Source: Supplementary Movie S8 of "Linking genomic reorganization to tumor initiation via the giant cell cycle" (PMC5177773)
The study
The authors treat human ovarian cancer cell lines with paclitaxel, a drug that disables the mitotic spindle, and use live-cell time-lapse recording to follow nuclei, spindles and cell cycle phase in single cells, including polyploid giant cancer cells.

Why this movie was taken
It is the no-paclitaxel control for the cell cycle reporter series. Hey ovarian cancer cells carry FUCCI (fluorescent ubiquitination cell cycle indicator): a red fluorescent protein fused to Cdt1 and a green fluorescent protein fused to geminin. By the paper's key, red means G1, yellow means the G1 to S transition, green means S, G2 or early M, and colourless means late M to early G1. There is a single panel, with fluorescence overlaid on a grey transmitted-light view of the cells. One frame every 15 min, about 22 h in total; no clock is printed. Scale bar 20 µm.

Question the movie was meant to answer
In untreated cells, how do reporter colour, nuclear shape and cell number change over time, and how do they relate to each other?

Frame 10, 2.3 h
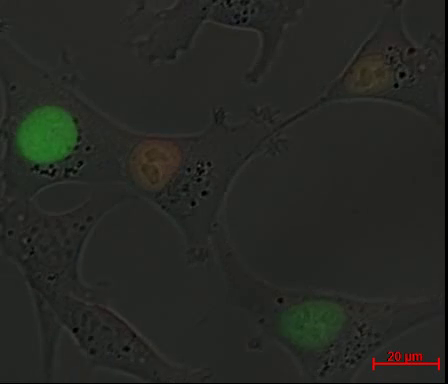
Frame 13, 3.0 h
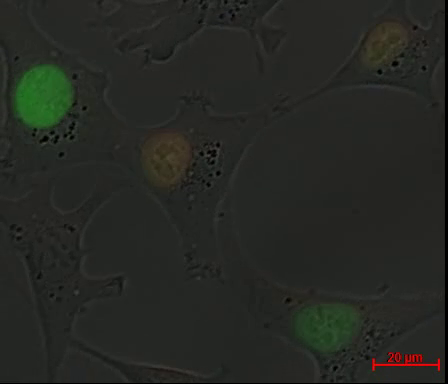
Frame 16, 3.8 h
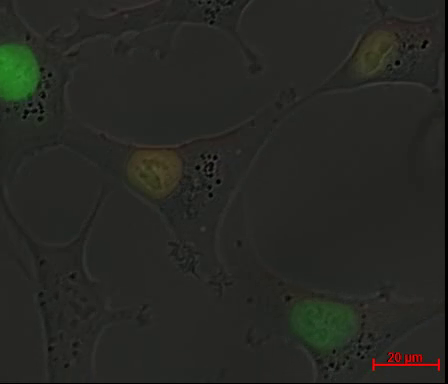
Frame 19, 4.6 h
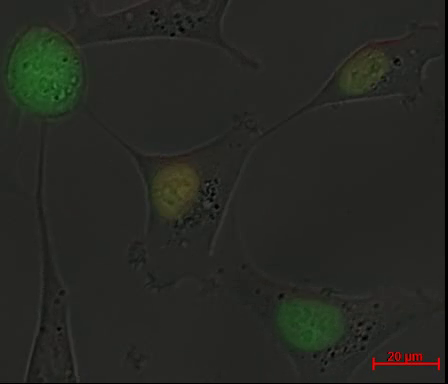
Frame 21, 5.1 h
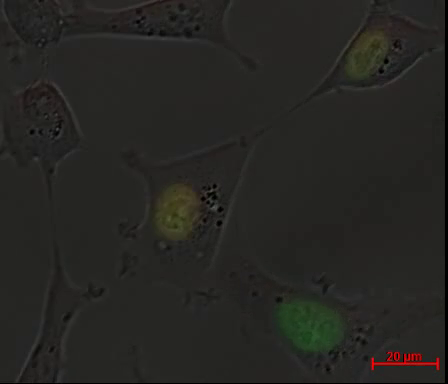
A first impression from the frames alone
Cdt1 reporter persists through S, G2 and mitosis and is handed to the daughters. Seen: the central cell goes from Cdt1 only to Cdt1 plus geminin by 2.3 h and stays mixed until envelope breakdown near 13.4 h. It still shows weak Cdt1 when geminin vanishes at 15.7 h, and Cdt1 is concentrated in nucleus-sized patches soon after. Known: by the paper's key, mixed signal marks only the G1 to S transition and the end of mitosis is colourless. Inference: the reporter is only partly degraded, through overexpression, weak SCF-Skp2 activity or slow turnover, and the daughters inherit it. If so, mixed or Cdt1-positive nuclei in the paclitaxel movies cannot be phased by colour alone.

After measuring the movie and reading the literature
G1 cell-cycle marker survives division in some cells
In one untreated cancer cell a red marker that should vanish when DNA copying starts did not measurably fall, stayed through division and reached both daughters, while in other cells of the same study it was partly or fully lost, so red or yellow colour alone does not fix the phase.

What is missing comes first: no S-phase marker, protein chase or raw channel accompanies this movie, so I can show what the reporter does, not why. The control rests on one complete cell.

A FUCCI cell should lose its red Cdt1 fragment as DNA replication starts. The central untreated Hey cell in S8 does not. By a threshold-free aperture, summed red is 60 just before mitosis, 56-57 in the rounded cell, 59 when geminin has vanished and 59 in the two daughters. Geminin in the same pixels falls from 146 to 12, so the method detects a real loss. A thresholded trace agrees apart from a dip while the cell divides. A loss of 10-25% could be missed. The weakening of red is mainly dilution into a larger nucleus and then the whole cell. Green nuclei lacking the red reporter show no red, which excludes bleed-through. The first reader's 'partly degraded' is not shown: there is no net loss, though synthesis could hide turnover. Passage to both daughters is supported here.

The reporter is not dead everywhere. Of six cycles followed to mitosis or geminin loss, red showed no net fall in two (S8; the S10 giant cell), stayed above 60% in two (S13 mother and one daughter), and was lost in two (S9 first cycle; the other S13 daughter). S9's second cycle was still falling when the movie ended. S11's green cell behaves normally. Against simple inheritance, S13's second division loses roughly a fifth to a quarter, and S10 red rises almost threefold across exit, so new synthesis contributes. S12 looks like S10 but its brightness scale is unreliable.

Uneven transgene expression is the simplest cause, since some S8 cells never show red, but this is inference.

The paper does not report it. Fig. 3B appears to show this cell, calls the mixed state G1/S and the brownish late mitotic ball colourless; Fig. 3A draws Cdt1 at zero in S and G2. Fig. S1 has BrdU, not with FUCCI.

The kind of failure is known: in chicken cells an older FUCCI reporter persists past G1-S and spoils phase calls, and yellow HeLa cells span 2-4C DNA. What is left is a human example carried through division, with variation between cells. Practical value: in S8, S10 and S13, red or yellow alone cannot place a nucleus in G1 or G1-S; S9's first cycle and S11 remain readable. EdU or PCNA with FUCCI and a cycloheximide chase would settle it.

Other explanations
1. Green bleed-through or autofluorescence: against it, brighter green nuclei have no red, and red precedes and outlasts green. <1%.
2. Cell held at G1-S until about 13 h: geminin climbs from about 2 h, nuclear area grows 2.7-fold, mitosis follows. PCNA or EdU is missing, so S-phase dates are inferred. 3%; it would not explain red in mitosis.
3. Red destroyed, then remade after division: aperture red is 54-60 in every window from f50 to f68 with no gap; a brief thresholded dip at f64-65 coincides with cells tearing apart. 5%.
4. Display scaling or focus: background constant at 38-39, neighbours steady, summed signal used. 3% in S8. Serious in S12, where both cells saturate then dim together.
5. Real degradation balanced by synthesis: not excluded, 30%; compatible with 'no net loss'.
6. Clone heterogeneity: cells with no red through the whole time they are seen (lower right, f1-57) show reporter expression is uneven. This supports a transgene cause over a biological one.

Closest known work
PMC13705591 (FuChi; opened, passages), nearest: an SCF-Skp2-type hCDT1 FUCCI in chicken cells gave an 'extended hCDT1 degradation curve, resulting in persistence of mCherry beyond the G1/S transition', making phase difficult to determine. Same failure and consequence. Differs: attributed to a non-conserved Cy motif; here human cells, with retention through mitosis and variation between cells.
PMC10958192 (Fucci5; opened, passages): yellow HeLa Fucci(SA)5 cells have 2-4C DNA, so yellow spans S phase. Differs: no red kept through mitosis in the passages read.
PMC11219882 (PIP-FUCCI; opened, passages): an improved Cdt1 reporter lost within 30 min at S entry and checked with EdU.
PMC6304118, PMC3774768: search openings only.
Left as new: one human cancer cell with no measurable net loss through division, and one sister pair that diverges. The search covers openly licensed titles and abstracts, so absence is weak evidence.

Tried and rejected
Bleed-through (control measurements flat at zero red); threshold bias (aperture repeat); repeated frames; focus loss (summed rather than mean signal). Earlier wording that red 'doubles' is dropped: it holds for the thresholded trace only (25 to 62) and the early aperture values are contaminated. S12 excluded from counts for changing scale. S9 second cycle and the S8 upper-right cell (red 18.6 to 27.7 while green rises, then leaves view) excluded as incomplete. Unequal S8 daughters (about 23 and 31 at f68) not pursued.

